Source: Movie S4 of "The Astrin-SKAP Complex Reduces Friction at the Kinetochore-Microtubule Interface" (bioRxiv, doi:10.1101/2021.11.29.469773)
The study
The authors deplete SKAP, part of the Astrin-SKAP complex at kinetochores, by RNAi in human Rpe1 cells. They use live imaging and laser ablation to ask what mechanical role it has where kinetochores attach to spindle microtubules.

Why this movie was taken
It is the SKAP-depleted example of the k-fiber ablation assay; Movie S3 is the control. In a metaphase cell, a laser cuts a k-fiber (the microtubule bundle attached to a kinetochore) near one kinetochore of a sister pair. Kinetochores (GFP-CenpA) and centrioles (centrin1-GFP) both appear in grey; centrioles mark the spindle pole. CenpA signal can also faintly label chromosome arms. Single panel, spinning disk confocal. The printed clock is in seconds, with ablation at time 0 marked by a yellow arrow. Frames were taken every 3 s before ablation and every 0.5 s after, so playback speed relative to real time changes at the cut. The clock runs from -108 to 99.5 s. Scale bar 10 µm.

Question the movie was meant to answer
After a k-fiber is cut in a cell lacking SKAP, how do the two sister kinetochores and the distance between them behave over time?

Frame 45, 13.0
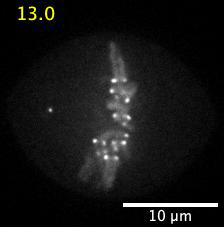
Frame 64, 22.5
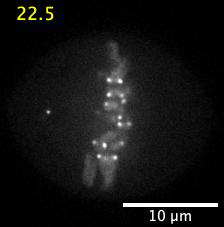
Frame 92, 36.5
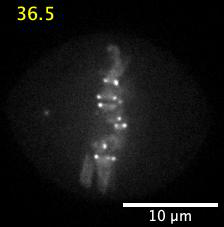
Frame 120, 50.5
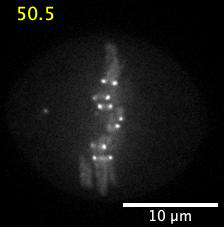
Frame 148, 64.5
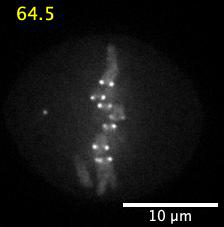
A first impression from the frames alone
The far sister's sliding depends on history rather than stretch: it is still at 1.4 µm spacing early and moving at 1.4 µm later. Seen: from 14.5 to 22.5 s the pair is held at about 1.3–1.4 µm and the far sister hardly moves relative to the pole. It starts to move near 27–28 s. Around 50 s, at nearly the same 1.4 µm spacing, it is moving poleward at about 3 µm/min. Its pace falls only modestly (roughly 4.5 to 3 µm/min on the contact sheets) while spacing falls from about 1.65 to 1.2 µm, and it then nearly stops by about 60 s. A simple viscous attachment would give the same speed at the same stretch. Inference: the intact attachment may switch between stuck and sliding states (static versus moving friction), or the far k-fiber may switch to tubulin addition only after sustained tension and then run at a rate set by polymerisation. Loss of SKAP might therefore change how sliding starts, not only its drag. This is one pair, viewed in projection.

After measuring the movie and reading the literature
A stalled kinetochore later moves at equal stretch
In one cell lacking SKAP, the uncut-side kinetochore of a chromosome with one cut tether first stayed still and later moved at about the same stretch, most simply explained by the known switching of kinetochores between movement states, although the switch itself was not imaged.

What could not be tested comes first. There is one cut SKAP-depleted pair, no microtubule marker and no 3D stack, and the far kinetochore's own pole is not visible. The one control cut pair does not show the pause: its back sister speeds up from 0.7 to 4.1 µm/min between 9.5 and 14 s with no plateau. Nothing here assigns the behaviour to SKAP.

The sequence itself is there in 1 of 1 pair. From 14.5 to 22.5 s the sisters sit 1.32 µm apart and the far one does not advance relative to the visible pole. It starts between 24 and 27 s, depending on the reference frame, reaches about 4 µm/min at 1.6 µm, and still moves at 2.5 when spacing is back to 1.32 µm. At matched spacing, early versus late speeds are -0.16 and 2.52 (pole), 0.97 and 2.70 (lab), -1.35 and 2.17 µm/min (neighbour). In the lab frame it is therefore slow, not still.

Focus jumps at 24.0-24.5 s, just before the start, and one sister is dim in each phase. Leaving out 23.5-26.5 s shifts the hinges by at most 0.5 s. Across nine defocus assumptions the 3D spacings of hold, onset and late slide overlap. The similar spacing survives; a stretch threshold for starting does not, and a waiting time fits as well.

The simplest account is a switch of movement state. The source paper already scores such a switch and reports it at 1.4±0.5 µm without SKAP, 1.0±0.2 in controls (Fig. 3F); Figs 2, 3 and S3 do not plot velocity against spacing. Armond 2015 already models kinetochores with hidden growing and shrinking states, so one spacing allows several velocities (PMC4664287); Burroughs 2015 disputes a simple tension threshold (PMC4764575). In uncut pairs, trailing-sister speed does not rise with spacing (r=-0.14 in 10 control pairs, -0.17 in 7 SKAP-depleted pairs). My earlier pooled version of that test was uninformative and is withdrawn.

Several results go against this reading. The slide slows from 4.1 to 2.1 µm/min as stretch falls, and start-up is gradual. State persistence was weak in the SKAP-depleted oscillation movie. A delayed response improves the pole-frame correlation from 0.58 to 0.80. Against static friction, the far sister crept before the hold at 0.94 µm, though by about 0.1 µm.

I put a state switch at 55% and a start barrier by friction at 15%. What is left as new is one pause-and-slide at similar stretch; two later papers on SKAP friction could not be opened.

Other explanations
1. Static versus moving friction at the attachment. For: pause, start, then movement at equal spacing; absent from the one control. Against: creep at 0.94 µm before the hold (about 0.1 µm, pole frame). Not separable from a switch without a growth marker. About 15%.
2. Delayed response to stretch. For: pole-frame correlation rises from 0.58 to 0.80 at 7-8 s lag. Against: lab-frame gain is small, 0.71 to 0.76. About 10%. A viscoelastic centromere alone has the wrong sign (inference).
3. Tilt, focus or reference frame. For: focus jump at 24.0-24.5 s, moving pole, far pole unseen, onset varies 24-27 s with frame. Against: loop sign is the same in three frames; hinges persist when 23.5-26.5 s is dropped. About 10% as the whole cause.
4. Load not reported by spacing (polar ejection force, neighbouring arms, bridging fibre). For: plate neighbours also move between phases. Not measurable here. About 10%.

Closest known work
Nearest opened: PMC4664287, Armond 2015 (keyword passages). Same: hidden growing/shrinking fibre states with two velocities plus a weaker centromere spring, so one spacing allows different velocities. Differs: intact pairs, no cut, no SKAP loss. Left as new: a pause and then a slide at similar stretch in one cut SKAP-depleted pair.
- Source preprint (opened): same assay, switch at high stretch; no velocity-spacing plot found.
- PMC4764575, Burroughs 2015 (passages): describes the tension-threshold model and argues that a spring threshold cannot trigger switching. Intact cells.
- PMC12407084, Demidov 2025 (passages): single Ndc80 friction in vitro depends on direction, not on history in the passages read.
- PMC4457160 (EB3 at kinetochores) and PMC4728446 (k-fibre cut, bridging fibre): search openings only.
- PMC9295892 and PMC13079265 (the published version and the SKAP friction-under-force follow-up): tried, not available; either may already report this.

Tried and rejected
Tests the claim needs:
- Growth marker, 3D tracks, several SKAP-depleted cuts, sham cuts: cannot be run.
- Control cut: run; no hold.
- Refocus exclusion and reference frames: run; loop sign kept, onset shifts 24-27 s.
- 3D correction: run; cannot show that stretch was higher at onset.
- Intact pairs: my first test (R2 0.001 and 0.000) pooled both sisters, so coherent motion cancels and near-zero R2 is expected by construction; withdrawn as evidence. Its dependence on the earlier state was +1.5/-1.5 in S1 but only +0.15/-0.04 in S2, so state persistence was not seen in the SKAP-depleted movie. Trailing-sister, drift-subtracted rerun: r=-0.14 and -0.17; within pairs -0.05 and -0.08. Rows were selected for pair motion above 0.5 µm/min, which narrows velocity; pairing is automatic, S2 is heavily thresholded, rows are not independent.
- Loop in intact pairs: falling minus rising at matched spacing 0.35 (S1, signs mixed) and 0.71 µm/min (S2, 4 of 5 testable pairs). Falling spacing favours a faster trailing sister by geometry, so this is not counted as hysteresis.
- Tracks discarded: single-spot tracking before repair (merge from frame 71), and control before 7.5 s (both sisters on one spot).

